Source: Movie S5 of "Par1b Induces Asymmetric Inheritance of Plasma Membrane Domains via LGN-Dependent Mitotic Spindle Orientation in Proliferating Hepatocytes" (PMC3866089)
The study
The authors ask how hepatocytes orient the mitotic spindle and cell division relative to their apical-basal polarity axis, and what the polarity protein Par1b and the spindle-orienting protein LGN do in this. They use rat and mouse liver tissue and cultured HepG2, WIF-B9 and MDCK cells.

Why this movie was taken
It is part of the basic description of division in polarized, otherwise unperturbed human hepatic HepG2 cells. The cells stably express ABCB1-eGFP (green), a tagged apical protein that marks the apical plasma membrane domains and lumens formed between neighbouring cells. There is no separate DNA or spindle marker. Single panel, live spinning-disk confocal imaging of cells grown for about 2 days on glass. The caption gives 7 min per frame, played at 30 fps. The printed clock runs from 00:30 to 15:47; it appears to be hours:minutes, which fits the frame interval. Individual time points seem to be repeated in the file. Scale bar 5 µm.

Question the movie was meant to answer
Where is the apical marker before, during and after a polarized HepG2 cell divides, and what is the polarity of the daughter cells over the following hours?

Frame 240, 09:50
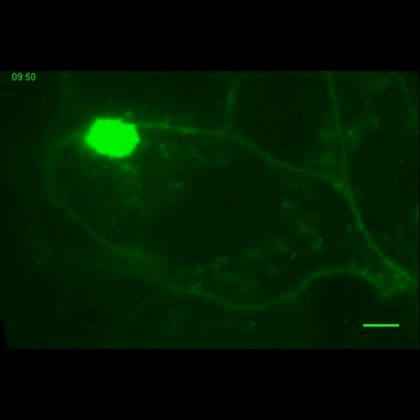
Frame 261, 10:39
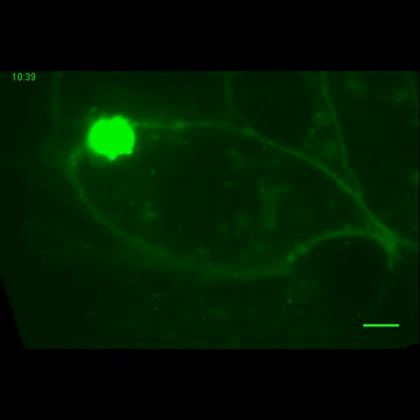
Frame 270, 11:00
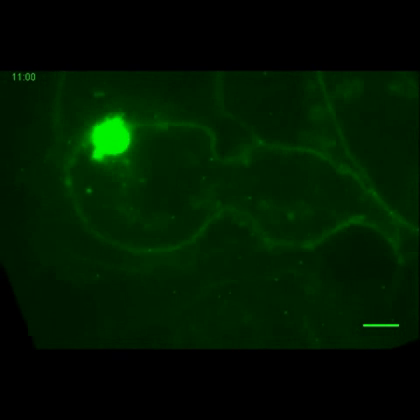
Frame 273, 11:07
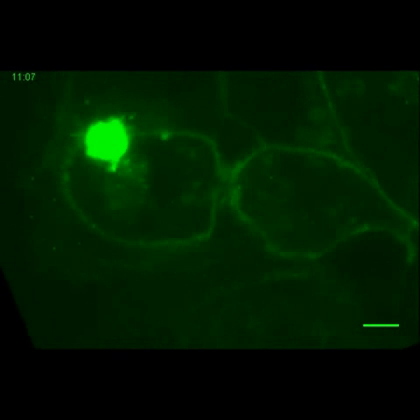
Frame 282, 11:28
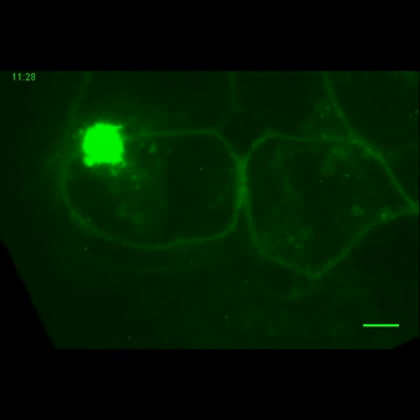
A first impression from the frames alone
The cleavage furrow cuts in at, or within a few micrometres of, a pre-existing three-cell junction. The Y junction resolved around 07:30 is still on the lumen-side border at 10:32-10:53. At 11:00 the furrow indents the border almost directly under it, with the neighbour-neighbour contact now meeting the far lip. The notes describe the junction and the furrow but never link them. In fly epithelia, tricellular junctions carry spindle-orienting cues related to the LGN/NuMA pathway, and their layout orients the spindle. A furrow meeting a junction would briefly create a four-cell arrangement, which is mechanically unusual. Possible readings are a cue from the junction, mechanical weakness there, or coincidence, since the furrow is also near the middle of the long axis. One event cannot separate these.

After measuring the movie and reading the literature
Liver cell pinches mid-cell, near a three-cell junction
In the one dividing liver cell that could be measured, the pinch forms near mid-cell and about 3 to 4 micrometres from where two neighbours meet it, a closeness that chance would often give, while the neighbours' contact stays behind and a small pocket opens.

Cause cannot be tested here: there is one measurable division, no spindle marker, no z-stack and no ablation. What can be judged is whether the sight needs a special cause.

A HepG2 cell with a bright bile lumen at one end divides between about 10:53 and 11:14. Two neighbours meet its upper border in a Y, clear from 07:30 to about 09:50. Each time point is shown three times, so the event covers few samples. Before furrowing the Y opens into a small delta, and its visible foot shifts to the right. The foot is 3.2 µm sideways from the furrow site just before ingression, 4.2 µm at 11:00 and about 5 µm at 11:07, ending on the shoulder of one daughter. The distant stem of the contact stays over the furrow. So the proximity is real in 1 of 1 division, but the furrow does not cut through the junction foot.

Cell geometry is enough to explain it. From 10:32 the furrow site lies 0.3-1.0 µm from the tip-to-tip midpoint of the cell, while the foot is 1.7-4.0 µm away along the axis. A random central plane would pass within 3.2 µm of some vertex in 38-51% of cases, within 4.2 µm in 50-62%. Against this, at 10:18 the foot was only 0.8 µm from the future site and nearer than the tip midpoint (2.1 µm), and the midpoint itself is uncertain by 1-2 µm. Junction and mid-cell coincide too closely to be separated by one event. I therefore put coincidence at about 75%.

The proposed cue also has an awkward direction. LGN in frog and Mud in fly at three-cell junctions orient the spindle; I infer that they draw poles, so a furrow would tend to lie elsewhere.

What is plainly seen is that the neighbours' contact stays behind while the furrow deepens, and a pocket opens: about 10 µm² at 10:53, 34 at 11:14, 61 at 13:27. Whether it is fluid or part of another cell is undecided. Detachment of neighbours, and neighbours entering furrows, are already described in other tissues.

The paper shows this division in Figure 4C without marking the junction, and the passages I read do not discuss it. None of five other movies resolves such contacts. Verdict: proximity confirmed in one cell, directness not, and no support for a junctional cue. Left as new is a single example of a known kind of neighbour behaviour.

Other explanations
All rest on 1 division.
1. Junction cue to the furrow (about 5%). For: the junction matched the future furrow site to 0.8 µm at frame 252. Against: foot 2.8-4.2 µm off by furrow onset; chance-level proximity; published cues act on spindle poles. Untested: LGN, tricellulin and tubulin were not imaged.
2. Mechanical weakness or loosening beside the junction (about 8%). For: delta at 246-255 and pocket at 267, at or before the first visible dip. Against: both cell sides are already indented at 11:00, and no comparable resolved junction is seen at the lower furrow site beforehand. Caution: a faint contact meets the lower border further left in frames 204-258, and a faint line lies under the lower furrow at frame 276, so a poorly imaged lower junction cannot be excluded. Untested: ablation.
3. Junction and furrow at different heights, or compression artefact (about 7%). Single plane with block artefacts; contacts are continuous over many time points. Remaining 5%: other causes.

Identity of the pocket (separate question): a space opened by rounding and ingression (about 65%), for: it grows with ingression; against: the delta comes first. Part of a neighbour entering the cleft (about 30%), for: cytoplasm-like early grey level, later growth, known neighbour insertion; against: nothing identifies a cell there.

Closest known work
Nearest opened paper for the link between junctions and division: PMC6381790 (Nestor-Bergmann 2019; passages). Same: tricellular junction positions and LGN relate to division orientation. Differs: Xenopus; spindle axis, not furrow position beside a junction.
Nearest opened paper for the cleft: PMC6023609 (McKinley 2018; passages). Same: neighbours occupy space at an ingressing furrow. Differs: columnar mouse intestinal organoids with daughters separated; here the daughters stay joined.
PMC6259594 (review 2018; passages): fly neighbour-cortex detachment and Mud at tricellular junctions; Xenopus junctions stabilised at the furrow.
PMC3866089 (source): same division, junction not discussed.
PMC2688032 (neighbour influence on cleavage, model; abstract opening only).
PMC5884674 and PMC5450930: tried, not in the collection.
Left as new: one HepG2 example of a neighbour contact staying behind, with a pocket visible for hours. No new rule for furrow placement.

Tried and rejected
Against my own reading: junction foot 0.8 µm from the future furrow site at frame 252, closer than the tip midpoint (2.1 µm); centroid-to-furrow distance grows from 0.3 to 2.1 µm; a single random border point is close to a vertex only in 19-39% of cases; stem within about 1 µm of the furrow; faint lower contacts were not in the vertex list.
Rejected: a Y fixed until it is cut (the foot shifts to the right shoulder); identifying the pocket by brightness (inconclusive); finding repeats in five other movies (contacts not resolved).
Limits: junction, furrow, vertices and pocket are hand-read; the watershed partly leaves out the lumen and its right tip jumps between frames (length 40-50 µm), so the midpoint is uncertain by 1-2 µm; the chance figures depend on choosing 3-5 vertices and do not cover distances under 2.5 µm.

